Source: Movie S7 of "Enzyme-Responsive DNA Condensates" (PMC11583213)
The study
The authors build synthetic, membrane-less droplets (DNA condensates, about 10 to 40 µm wide) from four-armed DNA nanostars joined by sticky ends. The nanostars carry single-stranded anchor strands that can pair with added DNA or RNA strands. The authors test how such strands, and enzymes that act on them, behave in the condensates. There are no living cells.

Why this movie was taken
It follows one condensate after a 14 nt DNA strand is put in the solution. This strand is complementary to the anchor, contains four deoxyuridines (a substrate for the enzyme UDG) and carries the fluorophore Atto 488, shown in cyan. No enzyme is stated for this movie. Three panels: left, bright field; middle, epifluorescence of the labelled strand; right, the two overlaid. The condensate itself is seen in bright field as a round outline. Experiments were done at 30 °C. The printed clock runs from 0 to 120 min in 121 frames, about 1 min apart. Scale bar 10 µm.

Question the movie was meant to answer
How is the labelled strand distributed between the condensate and the surrounding solution over time, and does the condensate's shape or size change?

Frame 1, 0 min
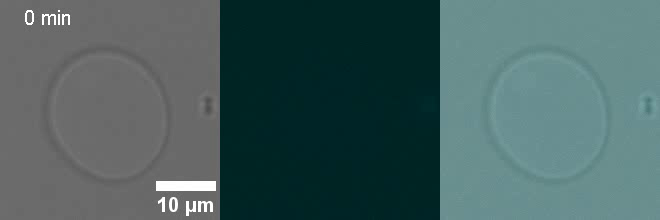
The condensate is a dense liquid-like phase of four-armed DNA nanostars, held together without a membrane by sticky ends that pair, let go and pair again. Such reversible bonds generally let a droplet relax toward a round shape under surface tension, and they leave a water-filled mesh that short strands should be able to enter. The nanostars also display single-stranded anchors, so the complementary 14 nt strand can hybridise to them. Binding should pull the strand out of solution and concentrate it in the droplet until anchors fill or the supply runs down. Its Atto 488 label reports where the strand is, though not whether it is paired. The four deoxyuridines would let UDG remove uracil and weaken the duplex, but no enzyme is stated here, so this run probably shows uptake and retention alone.

At 0 min the condensate is already formed, about 19 by 21 µm, with a smooth, slightly oval outline in bright field. The labelled strand has not detectably accumulated: Atto 488 is dim and even, with neither a bright droplet nor a bright rim. Either strand has barely reached this droplet or too little has bound to rise above background; the frame cannot separate these. The slight ovality may reflect incomplete relaxation or contact with the surface below.

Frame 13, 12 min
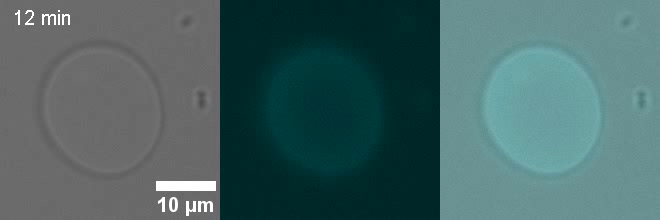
The condensate is now taking up the labelled strand and concentrating it above the surrounding solution. The solution itself brightens slightly from 0 to 8 min, before the droplet stands out, then fades again to 12 min as the droplet loads faster. Atto 488 in the droplet is barely distinguishable from that solution until about 6 min, then outlines the droplet. This order supports the idea that little strand had reached the droplet at first: it was still spreading from where it was added. The later fading of the solution probably reflects capture by this droplet and others, although spreading through the chamber could also lower it.

Strand accumulates first in a broad outer shell, with the centre still dimmer at 10 and 12 min. In epifluorescence, an evenly filled sphere would look brightest in the middle, so the core is probably truly poorer in strand. A free 14-mer should cross 10 µm of water in seconds, so anchors near the surface are probably capturing strands and delaying their inward movement. Slow diffusion through a tight mesh could contribute.

The droplet keeps its size and slightly oval shape, so this loading causes no visible swelling or loss of cohesion.

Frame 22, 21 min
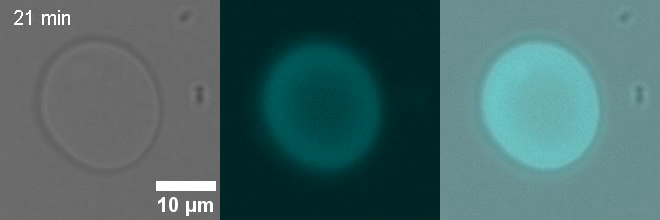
The condensate is still loading, with labelled strand building up faster at its periphery than in its core. Atto 488 rises steadily in the droplet from 12 to 21 min with no plateau, while the faint signal of the solution keeps falling. The droplet's anchors are therefore gaining strand while the surroundings lose it. The outer shell is still brightening, so its anchors were not full at 12 min; arrival of strand from solution may still limit uptake there.

The bright zone also broadens inward and the dim core narrows, which supports capture-slowed diffusion: each strand probably binds, lets go and rebinds, moves while attached to a mobile nanostar, or passes filled anchors until it meets a vacant one. The gradual inner edge would fit such exchange, though epifluorescence blur softens any front. The centre brightens a little, but some of that light must come from loaded shell above and below it, so how much strand has reached the core is uncertain.

The outline keeps its size and slight ovality, so sticky-end cohesion appears to tolerate this added DNA.

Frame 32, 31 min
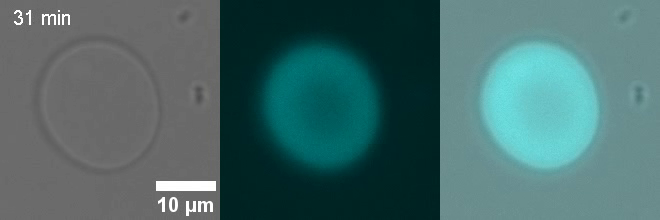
The condensate keeps drawing strand from a fading solution, but its outermost rim is now nearing its limit. Between 21 and 31 min the rim's gain in Atto 488 slows to about a third of its earlier rate, while deeper zones brighten at least as fast as before. Anchors at the rim are therefore probably close to full, and newly arriving strand is increasingly bound further in.

The shell's inner edge creeps toward the centre and the dim core shrinks, yet the core remains poorer in strand. Covering several micrometres in some 20 min implies an effective diffusion near 0.01 µm²/s, thousands of times slower than a free 14-mer in water. A filling front could produce this pace without slow strands: free strand crosses the filled shell and binds at the first vacant anchors, so the front advances only as fast as supply allows. Bound strands could also ride inward on nanostars as these swap sticky-end partners, or hop between anchors, although a 14 bp duplex probably opens only rarely at 30 °C. The gradient stays roughly concentric, which argues against stirring by internal flow.

The droplet's size and slight ovality do not change, so the network still absorbs the added DNA without visible swelling.

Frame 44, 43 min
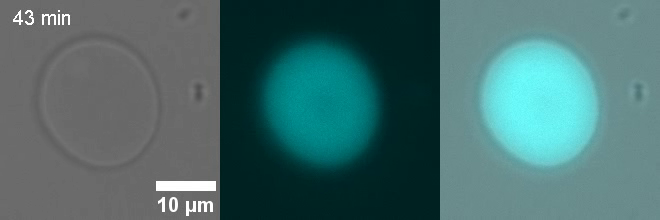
The condensate's core is now filling, as the inward-moving labelled strand converges on the centre from all sides. From 31 to 43 min the dim zone shrinks and loses contrast until only a faint dip remains, and the middle gains Atto 488 faster than the periphery. The core is probably not yet level with the shell, because an evenly filled sphere should look brightest in its middle and this one looks almost flat.

The outermost rim scarcely brightens any more, yet it does not fade while the signal in the solution keeps falling. A rim held at a level set by free strand outside would be expected to dim with it, so rim anchors are probably full and hold their strand tightly. Strand then reaches the core past this filled shell. That fits a front that advances as successive layers of anchors fill, which even fixed anchors would allow; loaded nanostars diffusing inward, or strands hopping between anchors, could also contribute, and the movie cannot tell these apart.

The droplet keeps its size and slight ovality, so cohesion survives loading of the interior as well.

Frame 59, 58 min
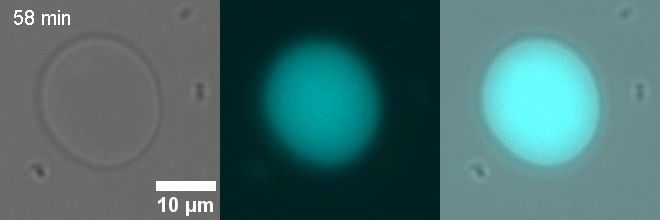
The condensate has evened out its load: labelled strand has reached the core, and uptake is slowing. The last central dip in Atto 488 disappears by about 46 min, and by 50 min the middle is brightest and fades smoothly toward the edge, as expected when epifluorescence views an almost evenly filled sphere. The centre then gains only slightly to 58 min.

The periphery has stopped brightening but does not dim while the centre gains. Strand is therefore not visibly redistributed inward from the shell; the core is filled by strand still arriving from outside. That the shell reached its ceiling first and the core then rose to match it suggests that anchors set the limit. The solution's faint signal also levels off by about 50 min, which fits the end of net uptake, but brightness cannot show how much free strand remains. This order of filling still does not separate moving nanostars, hopping strands and passage past filled anchors.

The droplet holds its size and slight ovality, and the surrounding solution does not brighten again, so the network retains its load without visible swelling or leakage.

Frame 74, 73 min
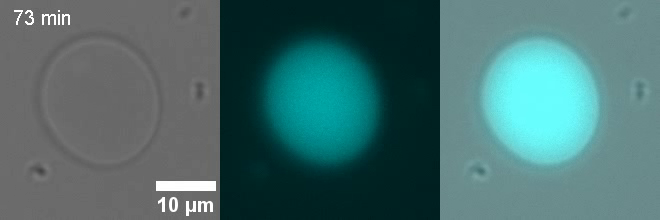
The condensate has reached a near-steady state, with its labelled strand spread through the whole droplet and held there. From 58 to 73 min, Atto 488 gains only about 1 percent in the centre and the periphery stays level. The profile remains brightest in the middle and fades smoothly to the edge. That fits the last few vacant anchors being taken after uptake has nearly stopped.

Full anchors are the likelier reason for this plateau, because the shell levelled off first and kept its load, but a shortage of free strand could have set in at the same time; adding more strand would separate these. Individual nanostars and strands may still exchange places, because a uniform label would hide such movement.

The solution stays dark and the droplet's signal does not fall, so net release and photobleaching must both be small over these 15 min. The duplex with its four deoxyuridines is therefore probably stable at 30 °C, as expected without UDG. Size and slight ovality remain unchanged.

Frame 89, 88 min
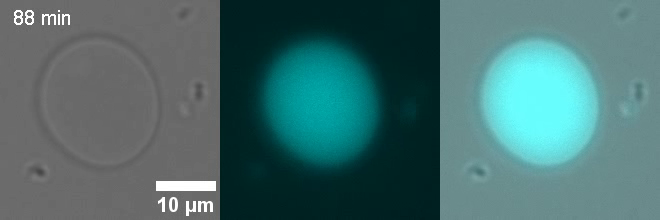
The condensate stays at its plateau: from 73 to 88 min it neither gains nor loses labelled strand appreciably, and Atto 488 remains brightest in the middle and fades evenly toward the edge. No dimming is detectable, so photobleaching is also too small to matter here. With the signal nearly level since 58 min, the strand-anchor duplexes probably persist. Strands that do come off would be likely to meet another anchor before escaping. This strengthens the view that the deoxyuridines alone do not destabilise binding at 30 °C.

The droplet's unchanged size and slight ovality show that its network remains cohesive. If the network is still liquid at 30 °C, so long-lasting an ovality points to surface contact or pinning. Other DNA condensates become gel-like below a transition temperature (PMC10044877), so a shape set during formation and relaxing very slowly is also possible.

At 88 min a small, faintly labelled body appears in the solution beside the droplet. It may be a drifting nanostar cluster that also captured strand, or debris; the droplet's intact outline gives no sign that it shed it.

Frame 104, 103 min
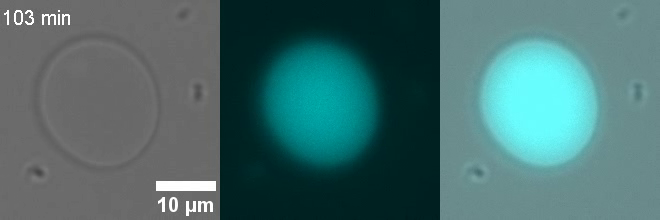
The condensate holds its plateau from 88 to 103 min: Atto 488 remains brightest in the middle and fades evenly to the edge, with differences no larger than the flicker between neighbouring frames, and the solution stays dark. Labelled strand has now stayed in the droplet for some 45 min since uptake slowed. Even if individual duplexes open now and then, the many neighbouring anchors probably recapture the strand, so net escape is too slow to detect here. The droplet's unchanged size and slight ovality show that its sticky-end network still tolerates the full load it has taken up.

The small labelled body seen beside the droplet at 88 min is sharper at 89 min and absent at 90 min. It, or a similar one, shows again at 91 and 92 min near the same resting particle and is gone by 93 min, while the droplet shows no bulge or local brightening. This fits a cluster drifting in and out of the focal plane rather than fusion with the condensate, though the gap between frames could hide a brief contact.

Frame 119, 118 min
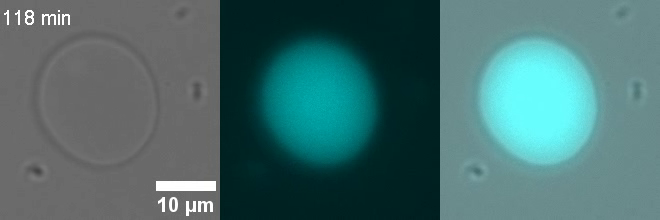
The condensate did not visibly change from 103 to 118 min. Atto 488 still fades smoothly from the middle to the edge, any variation is within frame-to-frame flicker, and the solution stays dark. Labelled strand has now been retained for about an hour after uptake slowed, so anchor pairing probably outweighs escape at 30 °C, and the four deoxyuridines do not by themselves cause visible release. Without a strand lacking the anchor complement for comparison, the movie cannot rule out some non-specific retention by the mesh.

The droplet also keeps its size and slight ovality, and stays fixed relative to the small bodies around it, which fits the idea that it rests on, or is pinned to, the surface.

Over the whole run, strand loaded the shell first, reached the core by about 50 min and then stayed, without visible swelling, shrinkage or dissolution. The rim levelled off early and never lost strand, which favours anchors filling layer by layer from the outside. Whether strand reached the core past filled anchors, by hopping or on moving nanostars remains open, as does how much free strand was left.

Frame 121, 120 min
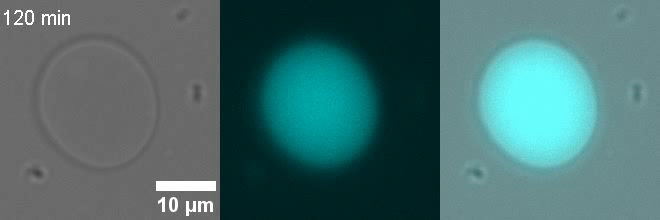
The condensate did not visibly change in these last two minutes. Atto 488 still peaks in the middle and fades evenly to the edge, the solution stays dark, and the outline keeps its size and slight ovality. The run therefore ends with labelled strand concentrated throughout the droplet and no net release detectable.

A small body resting near the droplet carries a very faint Atto 488 signal and may be a minor nanostar aggregate that also bound strand; its share of the label looks negligible beside the droplet's.

The end state suggests that anchor pairing can load a condensate without disrupting its sticky-end network, since the strand adds mass and charge yet causes no visible swelling. It also gives a useful baseline: if UDG were added, a falling signal could be attributed to uracil removal and duplex weakening rather than to spontaneous escape, provided illumination and temperature were matched.

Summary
The condensate is a membrane-less phase of DNA nanostars cohering through reversible sticky ends, with single-stranded anchors that can pair with the added 14 nt strand. For the first 8 min the solution brightens slightly while the droplet hardly stands out, so the strand is still arriving. The condensate then concentrates it, loading a broad outer shell first (8 to 31 min) while the solution fades and the core stays poorer. The outermost rim levels off from about 30 to 40 min and holds its signal as the bright zone closes on the core. This suggests that anchors fill layer by layer from the outside, and that binding rather than free diffusion sets the pace: a free 14-mer in water should cross this distance in seconds. The central dip disappears by about 46 min, and by 50 min the profile is brightest in the middle, as expected for a nearly evenly filled sphere. Uptake slows by 58 min and the signal then stays almost level to 120 min. Anchor pairing probably accounts for this retention. The sticky-end network keeps its cohesion throughout, and the deoxyuridines alone cause no visible release.

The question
The labelled strand moves from solution into the condensate, first into the shell (8 to 31 min) and then the core (31 to 50 min). The solution rises faintly to 8 min, falls until about 50 min and stays dark afterwards, while the droplet keeps its strand to 120 min. The 0, 8, 31, 58 and 120 min frames show this sequence. The condensate stays about 19 by 21 µm and slightly oval, its outlined area constant within about 1 percent, with no visible swelling, shrinkage or dissolution.

The movie answers the question clearly for one droplet, qualitatively. It does so only partly in quantitative terms: epifluorescence mixes light from different depths, brightness is not calibrated to concentration, and bright field would miss small volume changes or flattening along the viewing axis. The companion movie of the same system in which the droplet loses its label within about 15 min, apparently through UDG, shows that release would be visible.

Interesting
First, the rim stops gaining strand while the core is still filling, and never loses it as the solution fades. This fits a front of filling anchors, with new strand crossing the loaded shell to vacant sites; mobile loaded nanostars or hopping strands could contribute. I am fairly confident that the rim fills first, but not of the route inward. Two-colour confocal FRAP of strand and nanostar, with an anchor-free control, could separate these.

Second, loading leaves the droplet's size unchanged. In condensates of long single-stranded DNA, a complementary strand also enters behind an advancing front, but with about fourfold swelling (PMC12373509). Here the sticky-end network probably bears the cohesion while the anchors only carry cargo; my confidence is moderate. Varying the number of anchors per nanostar, or the strand's length, would test it.

Third, the oval outline persists for 120 min although a liquid network should relax. The droplet keeps its place relative to resting particles, so surface pinning is plausible, but very slow relaxation remains possible; my confidence is low to moderate. Side-view imaging on passivated surfaces, together with droplet-fusion timing, could distinguish them.

